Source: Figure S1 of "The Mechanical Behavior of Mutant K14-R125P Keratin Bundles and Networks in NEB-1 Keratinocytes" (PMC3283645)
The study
Mutations in keratins K5 or K14 cause the skin-blistering disease epidermolysis bullosa simplex (EBS). The authors stretch cultured human keratinocytes carrying normal or EBS-mutant K14 to ask how the keratin filaments and network respond to large deformations.

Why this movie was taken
It shows live NEB-1 immortalized human keratinocytes expressing GFP-tagged mutant K14 (R125P), grown to 80-90% confluence on a collagen IV coated silicone membrane. The membrane is pulled along one axis in steps, then returned in steps towards rest. Single panel, greyscale widefield epifluorescence; the bright signal is K14-GFP (keratin). There are 9 frames, one per strain step; the number at top left is the average cell strain (maximum in these trials 133%), and both the first and last frames read 0%. Each stretch step took about 30 s and a whole trial about 30 min; no clock is printed. The stretch direction and scale are not stated for this movie.

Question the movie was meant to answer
What happens to the mutant keratin bundles and network, and to the cells, as strain is raised and then lowered?

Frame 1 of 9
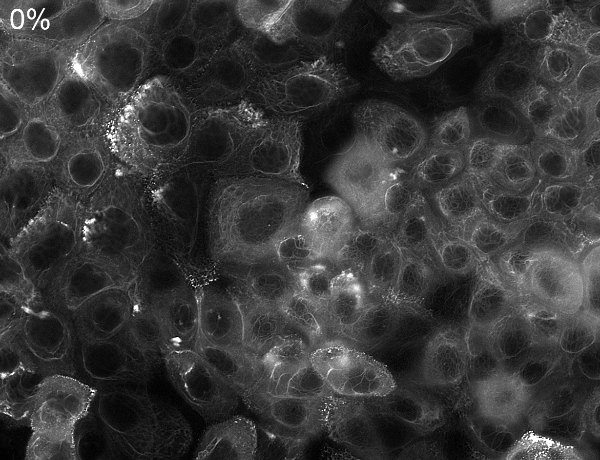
These keratinocytes carry their mechanical load partly on keratin: K5 and K14 pair into heterodimers that assemble into 10 nm filaments, which bundle, form a cage around the nucleus and, in epithelia generally, anchor to neighbours at desmosomes and to the substrate at hemidesmosomes. R125P lies in the start of the K14 rod, a segment critical for filament assembly, and mutations at this residue typically cause severe EBS. The stretch will test whether filaments built partly from this mutant subunit can straighten, extend and hold together, and whether the cells recover.

At rest, the mutant K14-GFP has still joined a continuous network in most cells. Fine, often curved filaments mesh over and around the dark nuclei, and thicker bundles run through the cytoplasm, so much of the network probably has slack to take up before it bears tension. Assembly is not uniformly normal, however: several brightly expressing cells hold bright granules along their margins, probably keratin aggregates, which other work places mainly at the periphery of R125P cells. They are present before any stretch, so load did not create them. Cells are polygonal to rounded and closely packed, with no obvious common elongation; hazier, brighter ones are probably thicker or lying above the focal plane.

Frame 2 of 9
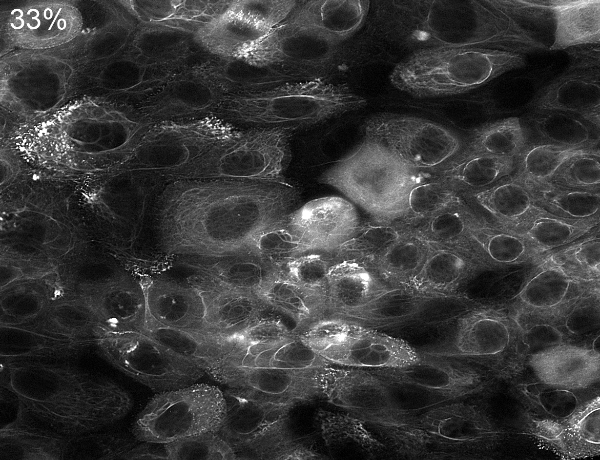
The keratinocytes are being drawn out passively with their substrate, and the mutant keratin network is deforming with them without visibly breaking. Neighbours keep their order and contacts while their nuclei move apart along one shared axis, which reveals the stretch direction. Tissue spacing shrinks modestly across that axis, as expected when a membrane narrows as it lengthens.

Many rounded nuclei and their K14 cages become oval along the same axis, so strain reaches the cell interior, probably through keratin together with actin and the surrounding cytoplasm. Several bundles running along the stretch now look straighter and more parallel, consistent with slack being taken up and filaments rotating into line. Some curved bundles remain, so loading is probably still uneven.

The peripheral granules persist in the same cells and spread apart with the cytoplasm. With a step of only about 30 s, this is more likely displacement than new aggregation, though focus shifts prevent a reliable count.

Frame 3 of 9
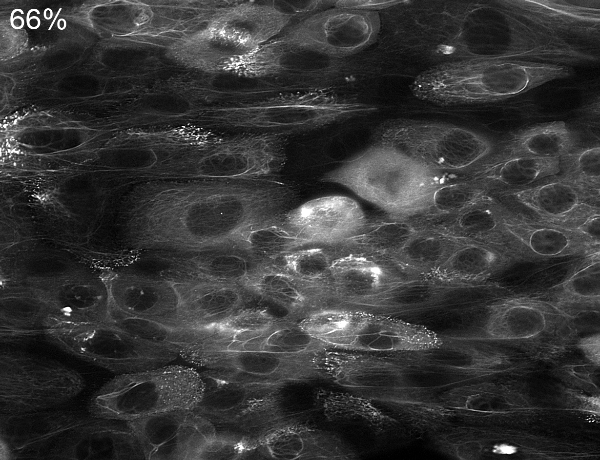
Strain is now passing into the keratin network as alignment and extension, and the mutant bundles are still holding at 66%. In the spindle-shaped cells, bundles have drawn into long, nearly straight tracks along the stretch axis, and fine filaments beside many nuclei have turned the same way. Much of their slack is probably used up, so further strain should increasingly stretch the filaments themselves. No bundle has clearly snapped.

Nuclei and their keratin rings are being drawn out too, only somewhat less than the tissue: spacing between neighbours grows by about 23% in this step and a typical nuclear region by about 18%. Strain therefore reaches the cell interior, with the cytoplasm taking up a little more than its share. Starting shape varies, so some keratin-ringed nuclei in the compact cluster still look nearly round while others have narrowed into ovals. In NEB-1 cells with normal K14, nuclei also lengthened less than the cell (PMC2390850), so this lag need not come from the mutation.

The granule patches spread along the stretch but remain in the same cells, again favouring displacement over new aggregation. A dark cleft is opening between one bright, thick cell and its pale neighbour, whose signals merged before the stretch; this could be a loosening contact or a dim neighbour.

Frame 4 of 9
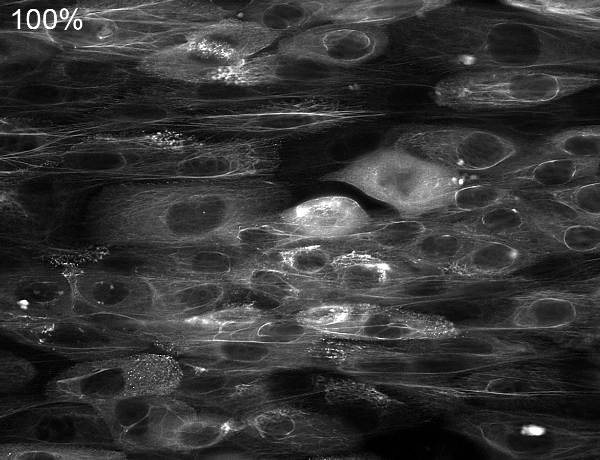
At twice their resting length on average, the keratinocytes are loading their mutant keratin network more directly, and it remains continuous. Around the spindle-shaped cells, bundles that still bowed around nuclei at 66% now run as taut, nearly parallel tracks. With less slack left, many aligned filaments are probably being stretched themselves. In other work, single intermediate filaments can more than double in length by unfolding α-helical coiled coils or, in keratin 8/18 filaments, chiefly by subunits sliding (PMC10273143); neither is resolved here. Lateral narrowing may also gather filaments together, making some tracks more prominent.

Nuclei and their keratin rings keep lengthening, but they are beginning to fall behind: a typical nuclear region gains about 11% while neighbouring cells move 17% farther apart. Stiffening of the nucleus, or bundles bypassing it as they straighten along its flanks, could explain the growing lag. Curved mesh persists around the large pale cell's nucleus, so load remains uneven.

The granule patches still in view travel with their cells without clear new aggregates. The cleft beside the bright, thick cell roughly doubles in width although the tissue is narrowing across the stretch, and almost no keratin signal remains in it. Local contact loss is now more plausible, though a cell lacking the reporter could still bridge it.

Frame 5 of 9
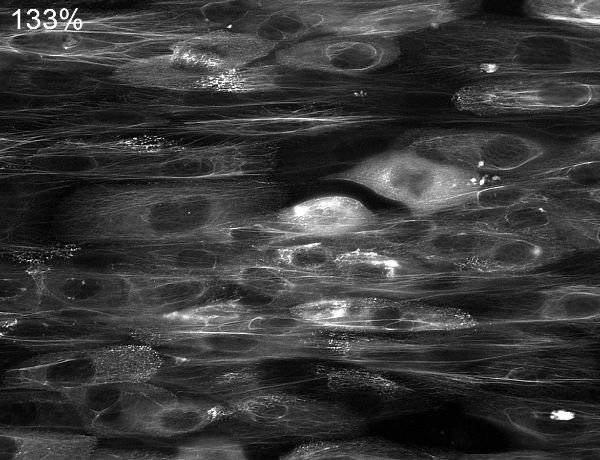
At 133%, the maximum reported for these trials, the mutant keratin network is still a continuous load-bearing scaffold. Long bundles beside the spindle-shaped cells can be followed through the step without a visible break, so subunits carrying R125P have not made this network brittle at this scale, although damage to individual filaments would be unresolved. Remaining oblique bundles swing closer to the stretch axis, and the already straight ones probably have to extend or slide within their bundles.

Neighbouring nuclei move about 14% farther apart, but a typical nuclear region lengthens only about 5%, so cytoplasm now takes up most of the added strain. One taut track still runs from the granule-rich tip of a spindle cell toward its neighbour, consistent with load crossing a contact, though overlapping cells could look the same.

Granule patches spread lengthwise in the same cells, with no clear filament collapse into new aggregates. The cleft beside the bright, thick cell both lengthens and widens, by roughly a third, while the tissue as a whole narrows across the stretch. That is more than passive deformation predicts and supports a contact that is giving way, probably by lost adhesion between the two cells; a cell without reporter in the gap is not excluded.

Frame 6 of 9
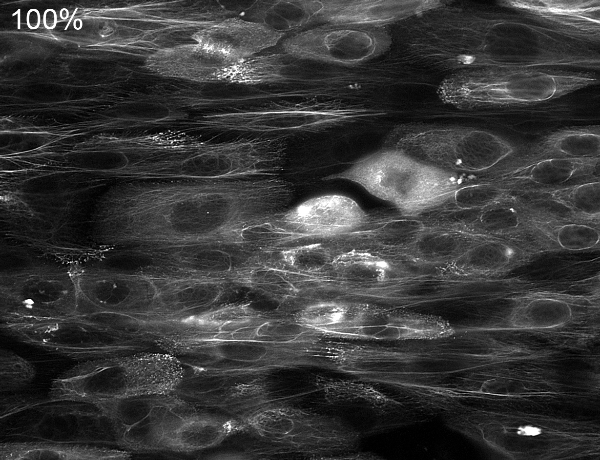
The keratinocytes are shortening with the recoiling substrate, and the mutant keratin network goes with them as a connected structure. Neighbouring nuclei come about 14% closer along the stretch axis, the fall expected from 133% to 100%, and the tissue broadens about 7% across it. The cells have therefore stayed attached well enough to follow the membrane back.

This first release step produces little visible slack. Bundles in the spindle-shaped cells remain mostly straight, and the network is at least as well aligned as it was at 100% during stretching, so many bundles probably still bear tension at double their resting length. Nuclei and their keratin rings shorten in proportion with the tissue and become broader ovals in the compact cluster. The fine mesh over the nucleus beside the bright pale cell keeps the crossed pattern it already had at 133%. No clear breakage or widespread buckling appears.

Granule patches compact lengthwise within the same cells, again behaving as passengers. The cleft beside the bright, thick cell shortens but hardly narrows, staying wider than it was at 100% on the way up. This contact therefore shows no sign of resealing, and its opening does not reverse with strain.

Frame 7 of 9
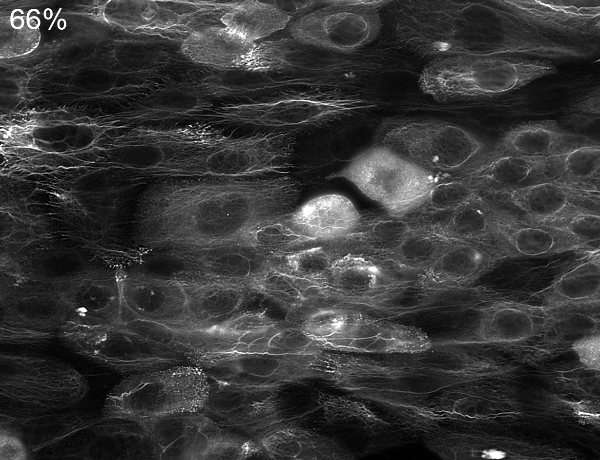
The mutant keratin network is going slack: the cells shorten with the membrane faster than their bundles can, so the bundles buckle. Many that were taut at 100% are now wavy, including those flanking the spindle-shaped cells, and short bundles fringing several margins look crimped. Nuclear spacing falls by about 18%, as expected, so attachment still holds, and many clustered nuclei round up with their keratin rings.

On the way up, many bundles were nearly straight at 66% and even at 33%. This hysteresis suggests retained extra length. Sliding within filaments or bundles is a good candidate, because single keratin 8/18 filaments lengthen by subunit sliding (PMC10273143); incomplete refolding or lost pre-tension could contribute. Buckled bundles remain traceable, so this is slack rather than clear breakage.

The granule-rich, mesh-caged cell near the margin returns to view changed. At 66% during stretch one side was packed with round granules among faint filaments; now thick wavy bundles dominate there, with granules left at its edge. R125P particles can join filaments within minutes in unstretched cells (PMC7177522), so aggregates may have been incorporated, or bundling may have gathered filaments between them. Another granular cell keeps its puncta, so blur alone is an unlikely cause. The cleft shortens but stays about three times as wide as at 66% on the way up.

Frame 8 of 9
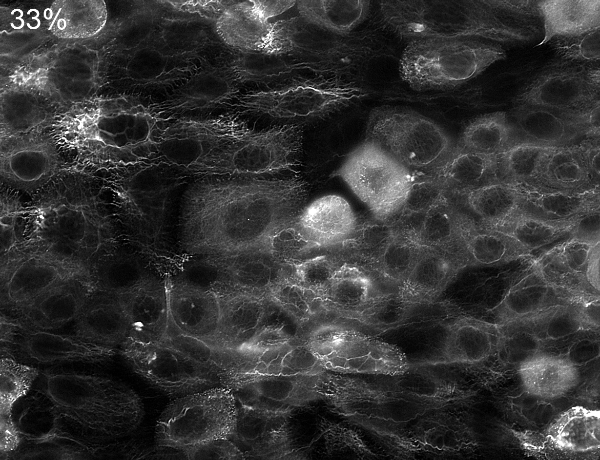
The mutant keratin bundles now have far more length than the shortened cells can hold straight, so buckling spreads and tightens. Bundles beside the keratin-rich, mesh-caged nucleus turn from gentle waves into sharp, closely spaced zigzags, and those flanking the upper spindle-shaped cell ripple too. Such short waves suggest that surrounding cytoplasm and cross-linked filaments restrain sideways bending; buckled keratin bundles in NEB-1 cells with normal K14 have been modelled in this way (PMC2390850). At 33% on the way up, several bundles were merely straightening, so the retained-length explanation gains support, although these cells are about 10% shorter than they were at that nominal strain, and slow refolding and sliding remain indistinguishable.

Nuclear spacing falls by about 23% along the axis while the tissue broadens about 13% across it, so the cells still follow the membrane. Most nuclei and keratin rings become rounder, recovering shape ahead of the bundles. The buckled tracks and nuclear mesh remain continuous.

Granule-rich regions now differ between cells. In the mesh-caged cell, crimped strands have largely taken over where granules lay, and the patch beside it looks like short strands rather than dots; a cell farther off still holds many puncta. No new aggregates are clear. The cleft beside the bright, thick cell narrows but has not sealed.

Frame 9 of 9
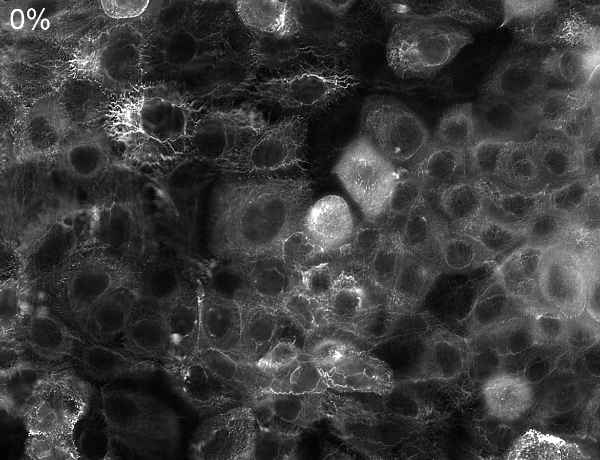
Back at zero strain, the keratinocytes have recovered their spacing, but their keratin network has not returned to its starting state. Bundles fringing the keratin-rich, mesh-caged cell and the upper spindle-shaped cell stay crimped into short waves, where at rest many filaments only curved gently. Filaments across the field also keep a slight bias along the former stretch axis that was absent at rest. The mutant bundles therefore end with excess length, probably from sliding, incomplete refolding or lost pre-tension. NEB-1 cells with normal K14-GFP also ended with wavier, thicker bundles after a similar stretch (PMC2390850), so this need not come from R125P.

Nuclear spacing falls about 19% in this step and the tissue broadens about 11% across it. Both return to within about 1% of their resting values, so the cells have followed the membrane home without lasting elongation. Many clustered nuclei round up or become slightly oval across the axis, and the mesh over some shows cross-axis ridges, consistent with compression folding it.

Crimped bundles now occupy the margin of the mesh-caged cell where granules lay at rest, although focus is poorer nearby. Buckled bundles stay traceable and a narrow cleft stays open. One large stretch cycle thus causes no resolved network rupture or collapse, though focus loss at some margins could hide local damage.

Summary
These keratinocytes share load between substrate adhesions, neighbours and an internal keratin scaffold, here built partly from K14-R125P. At rest (frame 1) most cells held a continuous, slack network, and some also had marginal granules, probably keratin aggregates. As the membrane stretched (frames 2-5, steps of about 30 s), cells elongated and narrowed by about a third. Bundles rotated, straightened and, by 100-133%, were probably extending or sliding themselves. Nuclei lengthened less than the tissue, and their lag grew: about 18% against 23% in the step to 66%, but 5% against 14% in the last.

On unloading (frames 6-9), cells followed the membrane back, but bundles shortened less readily. They stayed mostly straight at 100%, became wavy at 66% and were sharply crimped by 33% and 0%. Nuclear spacing returned to within about 1% of rest on both axes, while filaments kept waves and a slight bias along the old stretch axis. The whole trial took about 30 min; exact frame times are unknown.

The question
The movie answers this partly. Mutant bundles align and straighten as strain rises (frames 3-5), carry 133% without resolved rupture, then buckle on return (frames 7-9). The frames labelled 66% and 33% are not exactly matched in length: tissue strain is about 70% then 61%, and 39% then 25%. The hysteresis survives, because bundles wavy at 61% on release were straighter at both 39% and 70% during stretch. It points to retained length, which fits sliding in single keratin 8/18 filaments (PMC10273143), although lost pre-tension could contribute. Cells mostly stay attached, with no widespread network collapse.

The movie has no normal-K14 cells. In published trials NEB-1 cells with normal K14-GFP also stretched without network rupture, buckled during release and ended with wavier, thicker bundles (PMC2390850), so the main behaviour seen here is not peculiar to the mutant; subtler differences would need matched trials. Single-filament damage, molecular unfolding, later recovery and viability are not resolved.

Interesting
1. Granules may give way to bundles. The mesh-caged cell is packed with round granules up to 66% (frames 1-3), leaves view, and returns with thick wavy bundles in their place (frames 7-9). A neighbouring patch changes from dots to short strands, while a more distant cell keeps its puncta. Unstretched R125P cells turn over such particles within minutes and new filaments appear where they lay (PMC8714116), so stretch may not be the cause. Confidence is moderate for the change, low for its cause; confocal stacks of photoconverted granules, with and without stretch, could test it.

2. One contact appears to fail. The bright, thick cell and its pale neighbour merge at rest, separate by 66% and part further up to 133%. At 66% on release the cleft is about three times as wide as during stretch, and it remains at 0%. In normal-K14 cells, similar separations were attributed to lost intercellular adhesion (PMC2390850). Blurring of these thick cells in the first frames and a possible unlabelled cell in the gap limit certainty. Confidence is moderate to high for the gap, moderate for its cause; image membrane and desmoplakin through the cycle.

3. Buckles are short and closely spaced. Cross-linked filaments or cytoplasm may restrain bending. Confidence is high for short-wave buckling, moderate for restraint. Measure wavelength after plectin loss or actin disruption, and follow relaxation at 0% to distinguish lasting extension from slow refolding.

